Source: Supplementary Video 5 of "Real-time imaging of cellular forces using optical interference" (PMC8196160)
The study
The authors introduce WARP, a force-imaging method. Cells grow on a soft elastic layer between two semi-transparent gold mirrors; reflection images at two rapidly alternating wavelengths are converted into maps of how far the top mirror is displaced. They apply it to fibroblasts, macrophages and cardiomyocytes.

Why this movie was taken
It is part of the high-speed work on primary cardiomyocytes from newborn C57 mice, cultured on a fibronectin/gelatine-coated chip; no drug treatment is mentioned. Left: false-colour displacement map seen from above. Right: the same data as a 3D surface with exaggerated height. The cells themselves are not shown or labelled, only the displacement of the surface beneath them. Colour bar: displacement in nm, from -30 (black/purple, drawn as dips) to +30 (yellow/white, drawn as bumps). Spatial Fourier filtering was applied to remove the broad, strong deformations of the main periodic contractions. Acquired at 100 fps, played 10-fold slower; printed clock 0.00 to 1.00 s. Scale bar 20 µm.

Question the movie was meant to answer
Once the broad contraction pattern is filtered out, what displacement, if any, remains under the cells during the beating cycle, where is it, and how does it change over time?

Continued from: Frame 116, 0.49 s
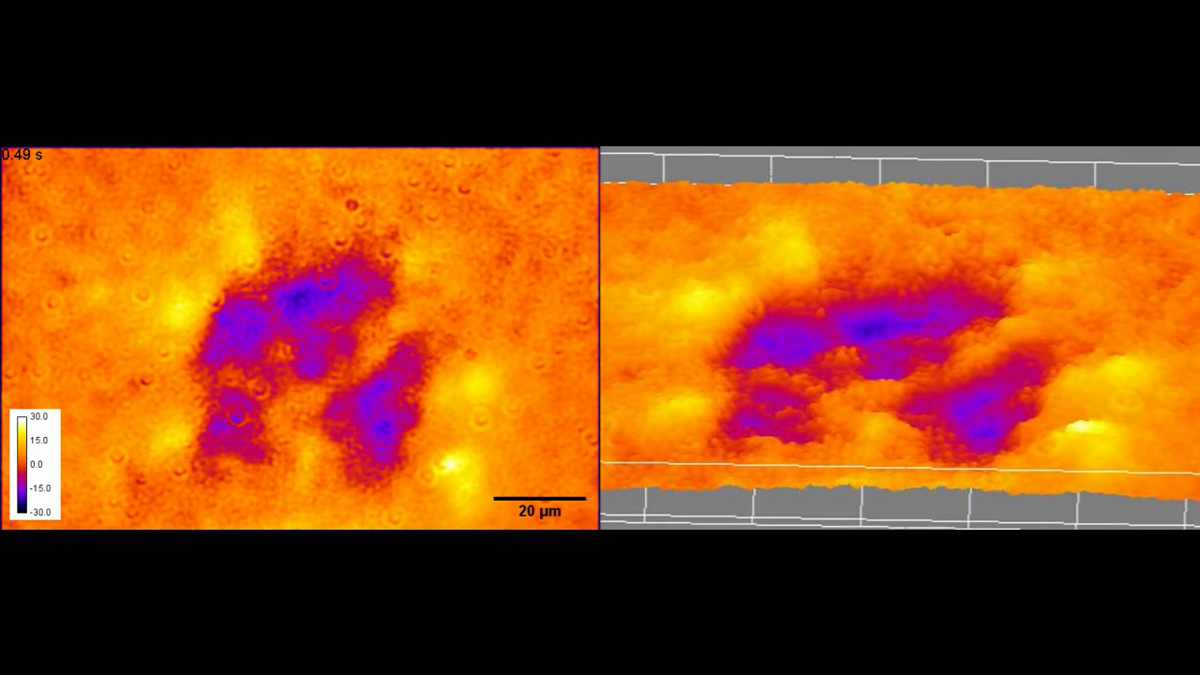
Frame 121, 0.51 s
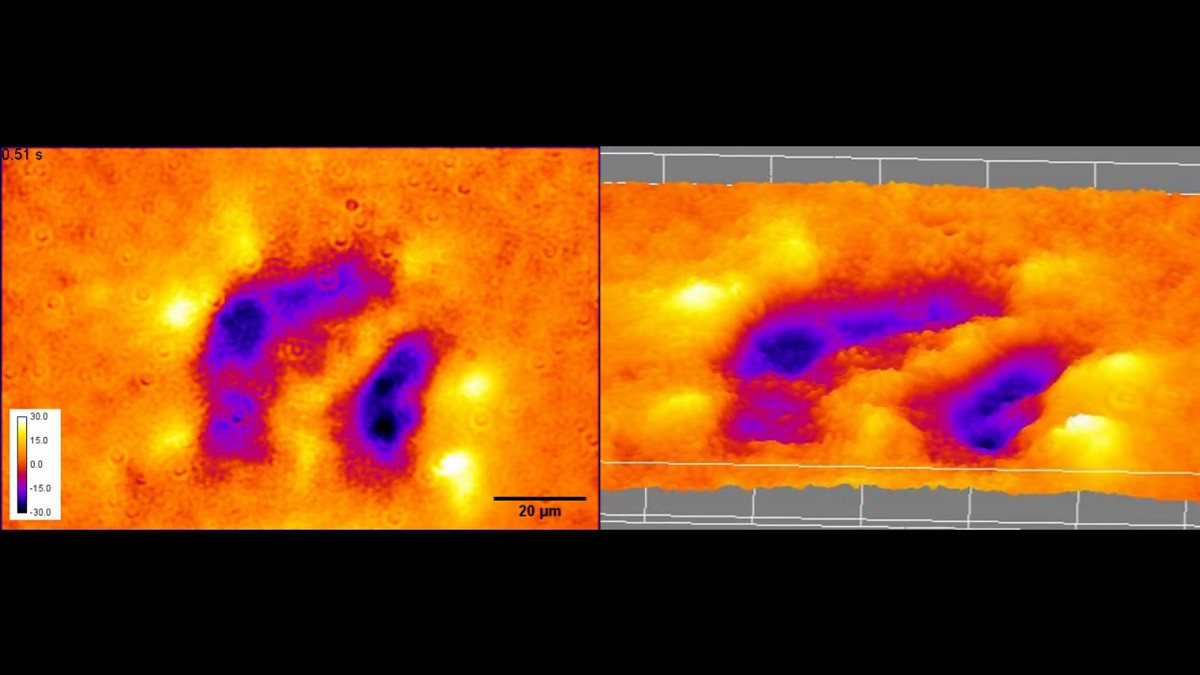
The cardiomyocytes are in the steep rising phase of the contraction that began near 0.48 s, with force building at every familiar site together. In the shorter zone two pits appear by 0.50 s, and by 0.51 s they join into a deep strip whose lowest point reaches the scale limit. The middle of the long zone keeps pace, gathering into a rounded pit about 10 µm across, while the inner pit changes little and the outer end deepens only modestly.

Both zones, the ridge and the surrounding lifts pass the half-way point of their rise within about 10 ms, near 0.50 s, so there is no detectable lead by either zone. That synchrony fits an action potential reaching both zones, with calcium-activated myofibrils pulling up at adhesions and pressing the cell body down; a slow wave of SPOC could not cross the field so fast. The lifts beside the shorter zone and outside the rounded pit strengthen with them, supporting local pull-push pairs. The rounded pit could be a nucleus, though none is visible.

The indentation inside the arc fades as the ridge between zones rises, weakening the case for one continuous cell body. The linked pits and ridge recall 0.09 s, suggesting a repeated contraction pattern.

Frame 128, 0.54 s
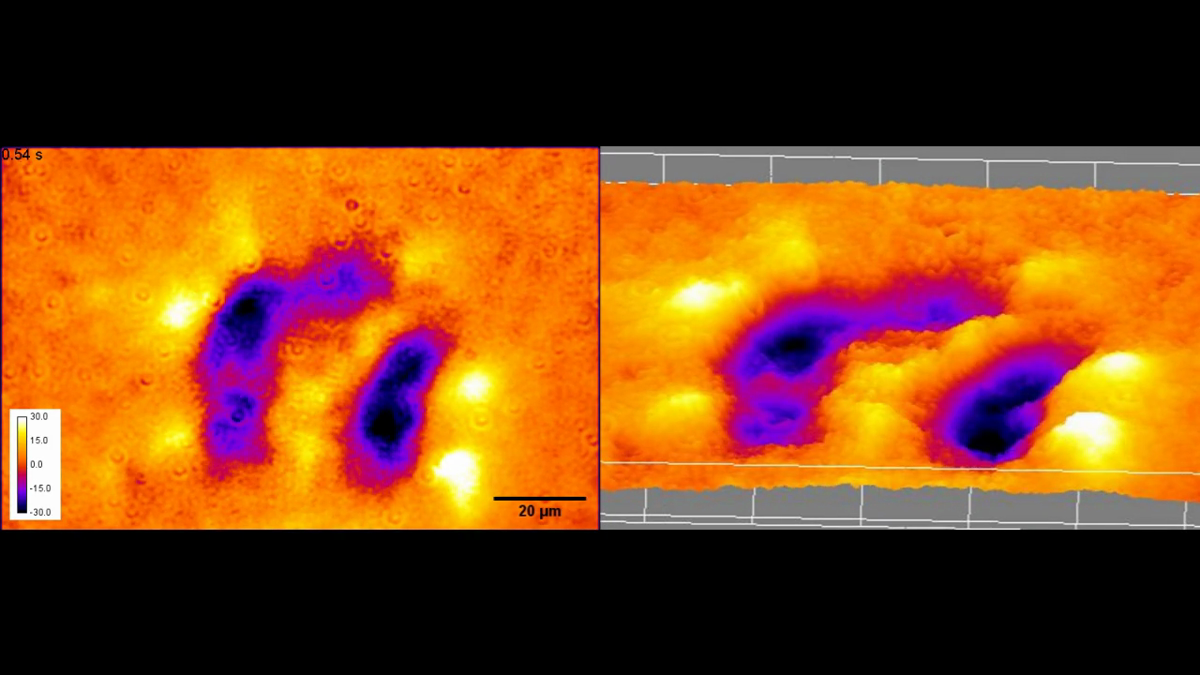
The cardiomyocytes are still building force in the contraction that began near 0.48 s, and the shorter zone carries the largest area of deep push. Its two pits deepen sharply by 0.52 s, then more gradually spread into a nearly continuous trough at the -30 nm limit, so any later peak there may be hidden. The lifts beside it strengthen in parallel, as expected if myofibrils pull harder on existing adhesions and press the cell body down between them.

In the long zone, the middle pit also reaches the limit by about 0.53 s and stretches along the arc, over about half the near-limit area of the shorter zone, and the outer end gains a small pit. Meanwhile the stretch leading to the inner end shallows and the ridge between the zones rises. Probably shortening bundles are drawing load toward the bend, although filtered remnants of the main beat could sharpen this contrast.

The changing shape of the middle pit weakens my nucleus suggestion. The resemblance to 0.09 s is only partial, because then both ends of the long zone still held deep pits.

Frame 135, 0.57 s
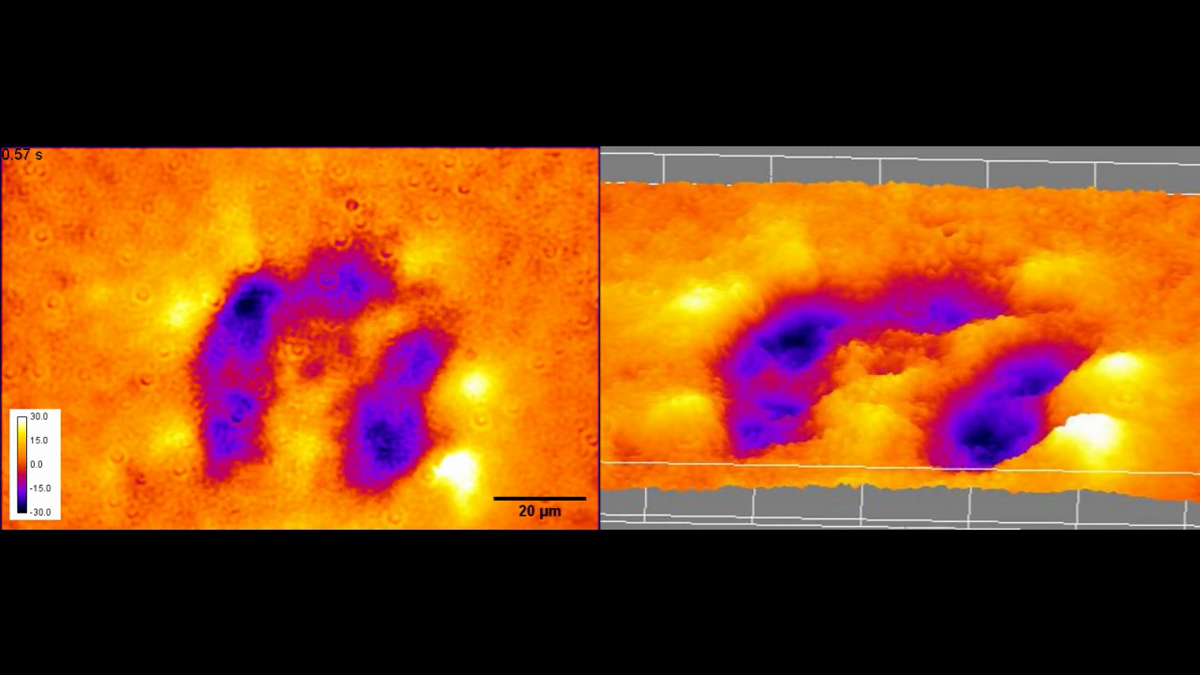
The cardiomyocytes pass the local peak of this contraction and start to unload, first in the middle of the shorter zone. Its trough holds until about 0.54 s; then its middle rises from near -30 to about -20 nm by 0.57 s and its outer arm starts to follow, while the end beside the strongest lift is still near -28 nm. The result is a broader depression with two separate pits. In the long zone the middle pit shrinks more slowly into a compact core at the bend, still at the limit, and the lift outside it starts to fade. The two ends of the long zone hardly change.

Whereas loading was nearly simultaneous, unloading is again regional, which is typical of relaxing cardiac muscle: calcium is probably falling and cross-bridges are detaching earlier in some bundles than in others. Partial activation during such a decline is also the state in which sarcomeres can start to oscillate on their own.

The strongest lift stays high together with the pit nearest to it, so pull and push remain paired there even though the trough as a whole is shallower. The hollow of the arc sinks slightly, as it did after 0.09 s while the cells were unloading.

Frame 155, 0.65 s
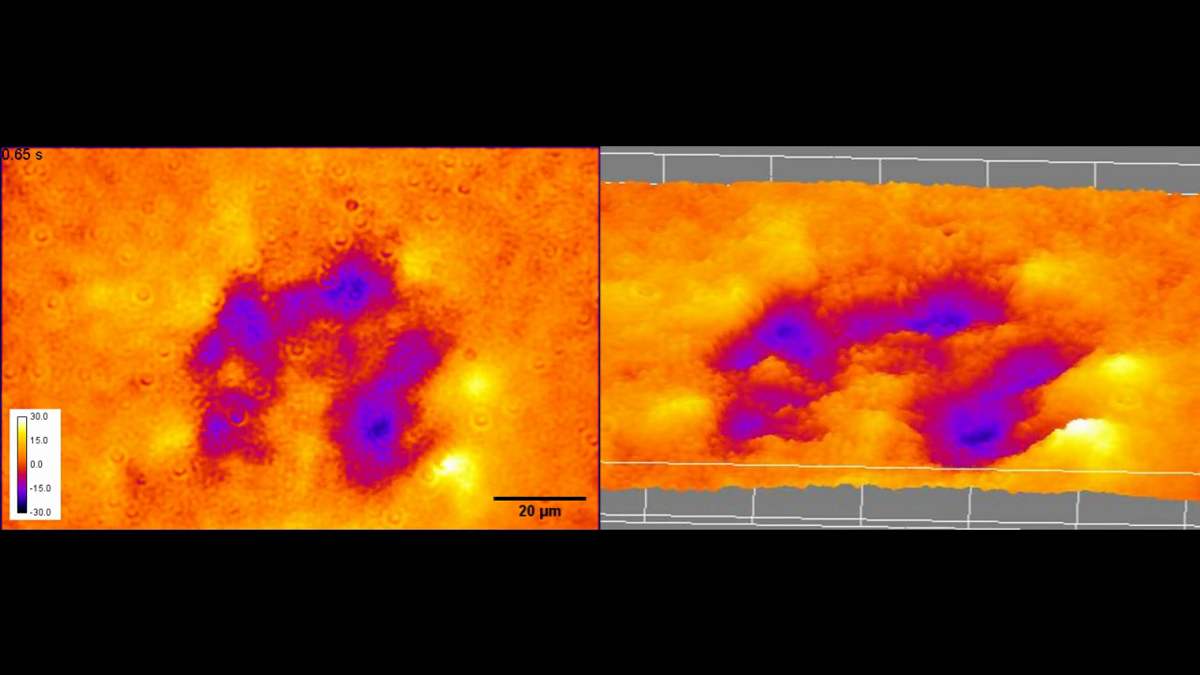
The cardiomyocytes are relaxing unevenly, with small reversals on the way down. The long zone's middle pit contracts between about 0.58 and 0.61 s, losing about two-thirds of its deeper area although its core only eases from the limit to about -26 nm, and then shallows further to -21 nm. The arm from there to the outer end breaks into weak patches. Meanwhile the stretch between bend and inner end drains, so the remaining inner push collects close to the arc's tip at nearly constant depth, as load also did near 0.16 s.

The shorter zone is not a simple decline. It shallows until about 0.61 s, then its deepest push regathers about 5 µm closer to its middle, which deepens again by a few nanometres by 0.65 s. This small reload comes roughly 0.1 s after the peak and, like the one at 0.29 s, has no matching rise of the strongest lift. Sarcomeres in neighbouring bundles are probably trading tension, as in SPOC or in a tug-of-war between stronger and weaker sarcomeres, rather than being triggered afresh.

That strongest lift shrinks by 0.65 s, in step with the pit closest to it. The ridge between the zones also sinks again. A filtered remnant of the main beat could still contribute.

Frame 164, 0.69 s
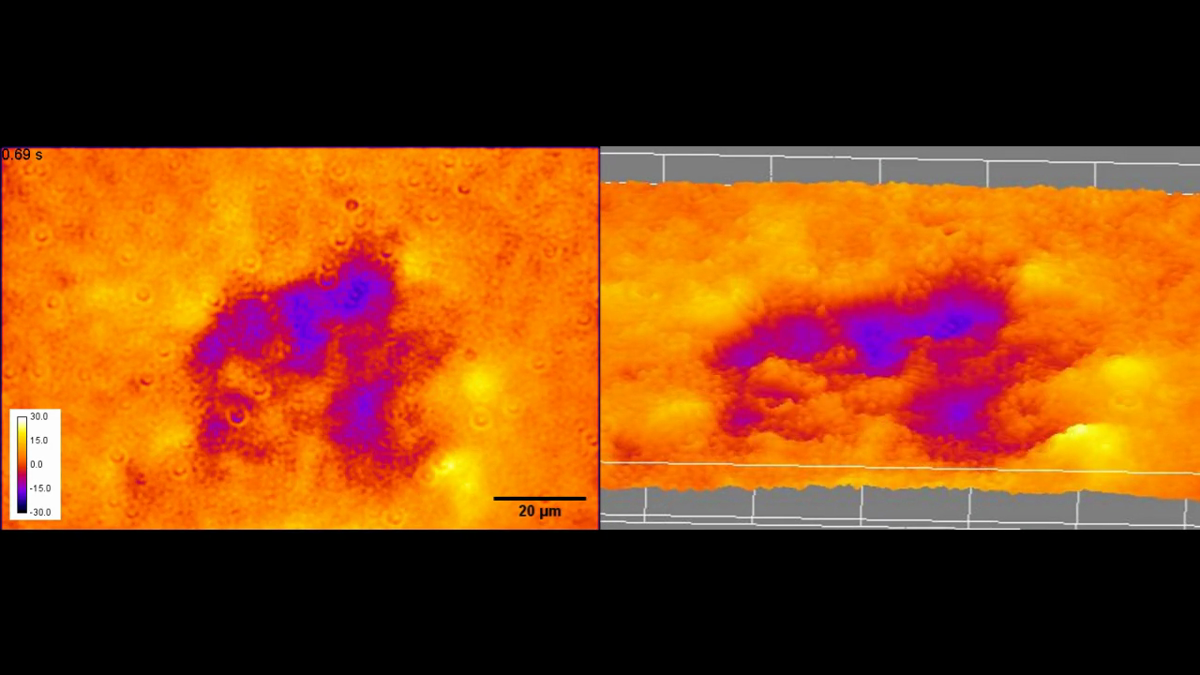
The cardiomyocytes enter a second, faster stage of relaxation in the shorter zone while load gathers in the long zone. The shorter zone's outer arm fades first. Its deep pit holds until about 0.66 s, then drains over the next 20-30 ms to a small, shallow core, and the lifts beside it weaken too, as expected if myofibrils there release their pull.

The long zone loses depth at the bend and outer end, but from about 0.68 s a new pit forms between the bend and the inner end and extends into the hollow of the arc, which deepens by about 10 nm in 20-30 ms. The inner pit stays. An increase in push at one place while every lift is falling is not simple relaxation. A late local contraction of the SPOC kind could carry this load, or the cell body may be settling as its shape recovers; a filtered remnant of the main beat could also shift this way.

The ridge between the zones gives way to a weak column of indentation. A similar link appeared near 0.43 s, also when the lifts were low, so it probably belongs to the least loaded part of the cycle.

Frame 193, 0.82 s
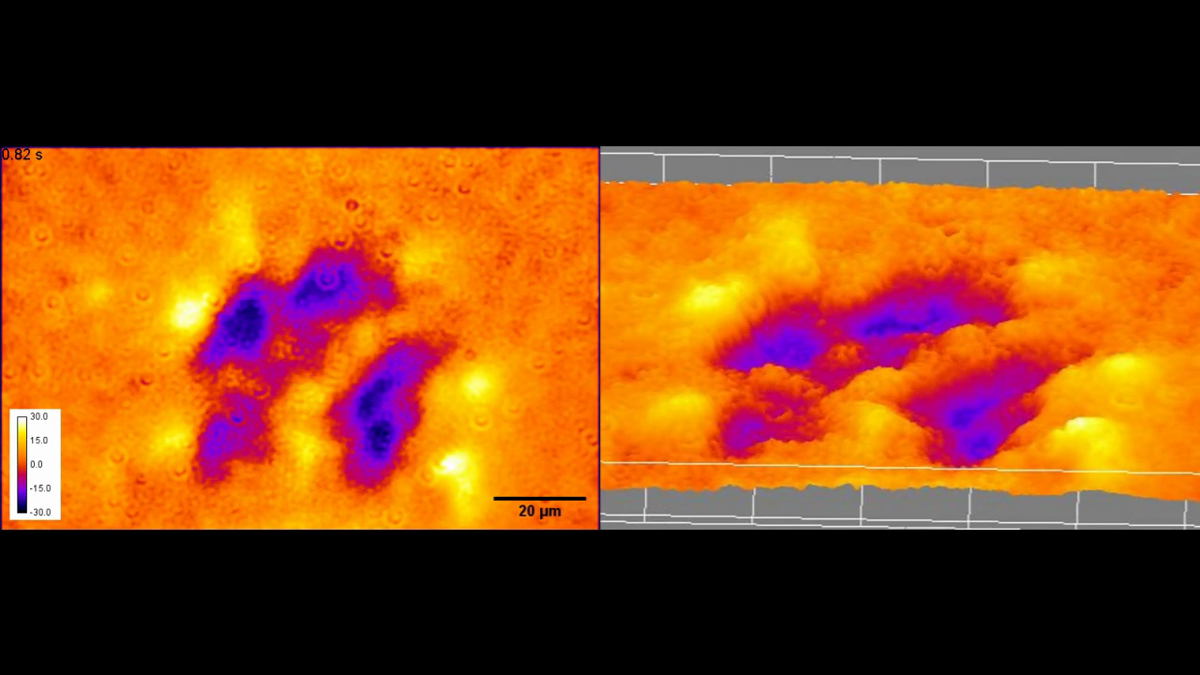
The cardiomyocytes finish relaxing and then reload both zones strongly and together. Until about 0.73 s the shorter zone drains and the lifts beside it weaken. The long zone is not idle: the deepest point of its inner pit moves about 13 µm from the tip side toward the bend between 0.71 and 0.77 s, roughly 0.2 mm/s, while all lifts are near their lowest. A low-force push travelling along the cell during the quiet phase is the clearest match so far to a SPOC wave, though a shift of the settling cell body cannot be excluded.

From about 0.79 s everything changes within 30 ms: two pits reappear in the shorter zone, the bend deepens almost to the scale limit, and the outer end regains a pit. The ridge between the zones rises and lifts sharpen all round, most strikingly outside the bend. Such a synchronous rise at familiar sites fits an electrically triggered calcium release re-tensioning myofibrils on persistent adhesions, with the beat only partly removed by the filter.

This onset comes about 0.31 s after the last. In another recording from the same study, cardiomyocytes beat in unison at gaps from about 0.3 s to over 1 s, so two beats this close are plausible. The central column preceded both onsets, supporting it as a late-relaxation feature.

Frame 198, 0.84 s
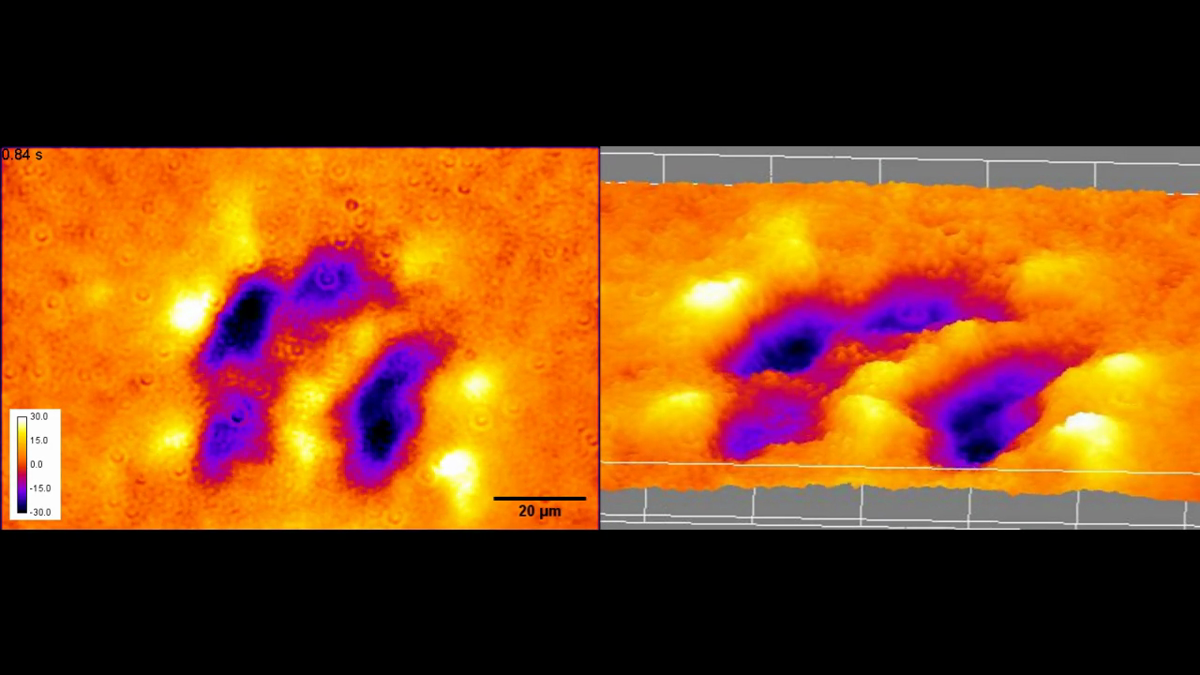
The cardiomyocytes are still in the steep rise of this contraction, loading the bend of the long zone and the shorter zone together. Most of the change falls within about 10 ms. The bend then elongates along the arc and the shorter zone's two pits fuse into one trough. Both now reach the -30 nm limit, so any further peak could be hidden.

The lifts outside the bend and beside the shorter zone brighten toward the upper limit in step, and the ridge between the zones rises. This is what myofibrils would do if they pulled up on existing adhesions and pressed the cell body down between them. The outer end deepens modestly while the inner end hardly changes, so the extra load is going to the same places as in the last beat.

As before, all sites pass half of their rise within about 15 ms, which fits near-simultaneous calcium activation more than a wave, though mechanical coupling or filtered beat remnants could contribute. The sharing differs somewhat: the lift outside the bend reaches nearly 30 nm, against about 22 nm last time, and the bend holds nearly as much near-limit indentation as the shorter zone.

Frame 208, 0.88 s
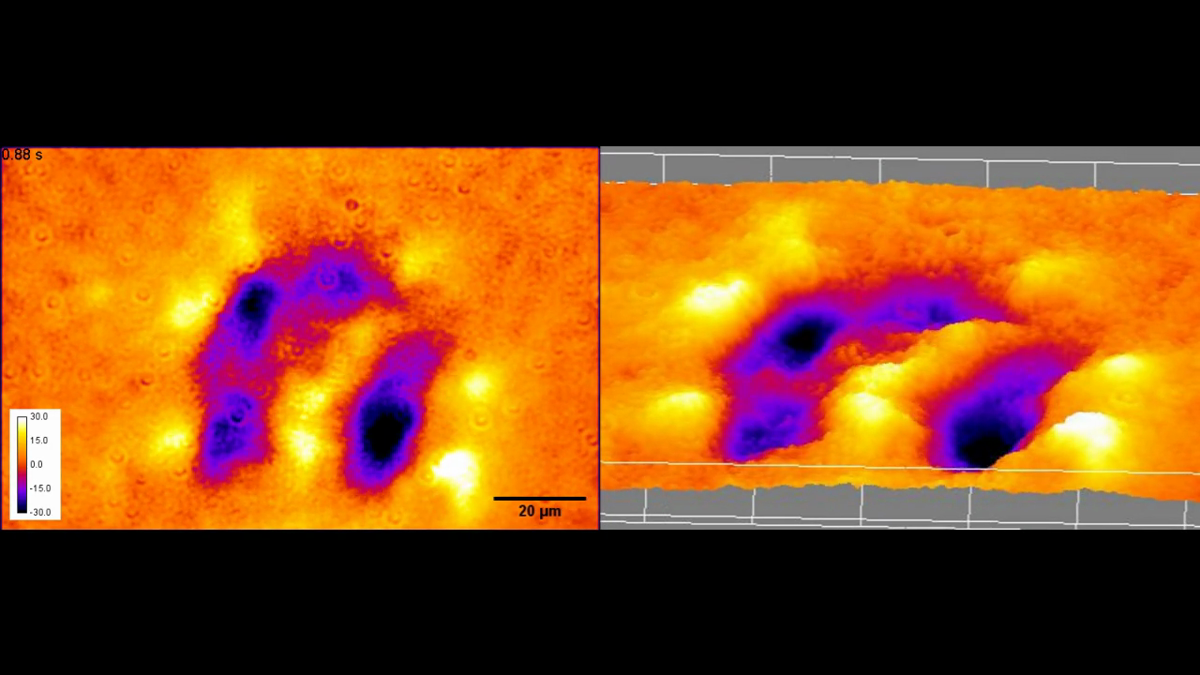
The cardiomyocytes pass the local peak of this contraction at the bend of the long zone while still concentrating load in the shorter zone. The bend's pit holds or slightly deepens until about 0.86 s, then drains from the side facing the outer end within 20-30 ms, leaving a compact core on the side nearer the inner end. The lift outside it fades in step, so pull and push stay paired there. In the shorter zone, the outer arm shallows while a rounded pit at the scale limit grows at the other end, beside a strong lift that persists; the centre of the deep area moves about 3-4 µm that way.

In both zones, then, load is being handed along the long axis rather than falling everywhere at once. Cross-bridges are probably detaching progressively from one end of the bundles while sarcomeres further along still hold or shorten, as in a travelling SPOC wave; bundles with fixed differences in relaxation time, or a reshaping cell body, could also do this. The deepest point at the inner end shifts several micrometres toward the tip, as load did while the earlier contractions unloaded. The ridge between the zones stays raised.

After the last peak the middle of the shorter zone let go first and the bend outlasted it, whereas now the bend goes first. That reversal fits variable load sharing, although changing filtered remnants of the main beat remain possible.

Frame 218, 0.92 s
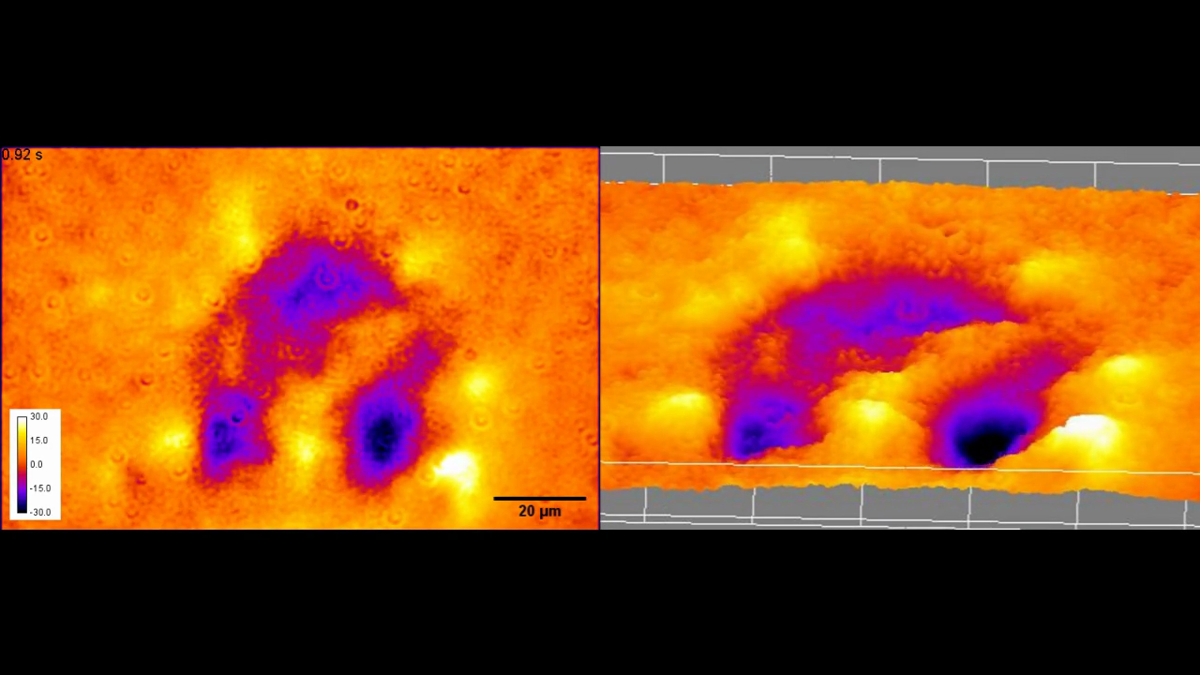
The cardiomyocytes are relaxing in stages: the long zone's bend gives up its load first, while the shorter zone only starts to unload at the end. The bend's pit loses most of its depth between about 0.89 and 0.92 s, after the lift outside it has flattened. The arm from there to the outer end then returns nearly to zero, leaving the outer pit isolated and only slightly shallower.

In the shorter zone the unloading runs from the outer arm toward the other end: it crosses -20 nm near 0.87 s in the arm and only near 0.93 s about 15 µm further along, roughly 0.25 mm/s. That repeats the direction and approximate speed of the sweep between 0.13 and 0.22 s, which strengthens a travelling release of cross-bridges along the myofibrils over random bundle-by-bundle detachment. The end beside the strongest lift stays at the scale limit until about 0.91 s, and the lift stays high with it.

Indentation spreads from the inner end into the hollow of the arc, gathering between the inner end and bend by 0.92 s, much as it did near 0.69 s. This recurrence fits late local contraction or the cell body settling back, but a filtered remnant of the main beat could recur too.

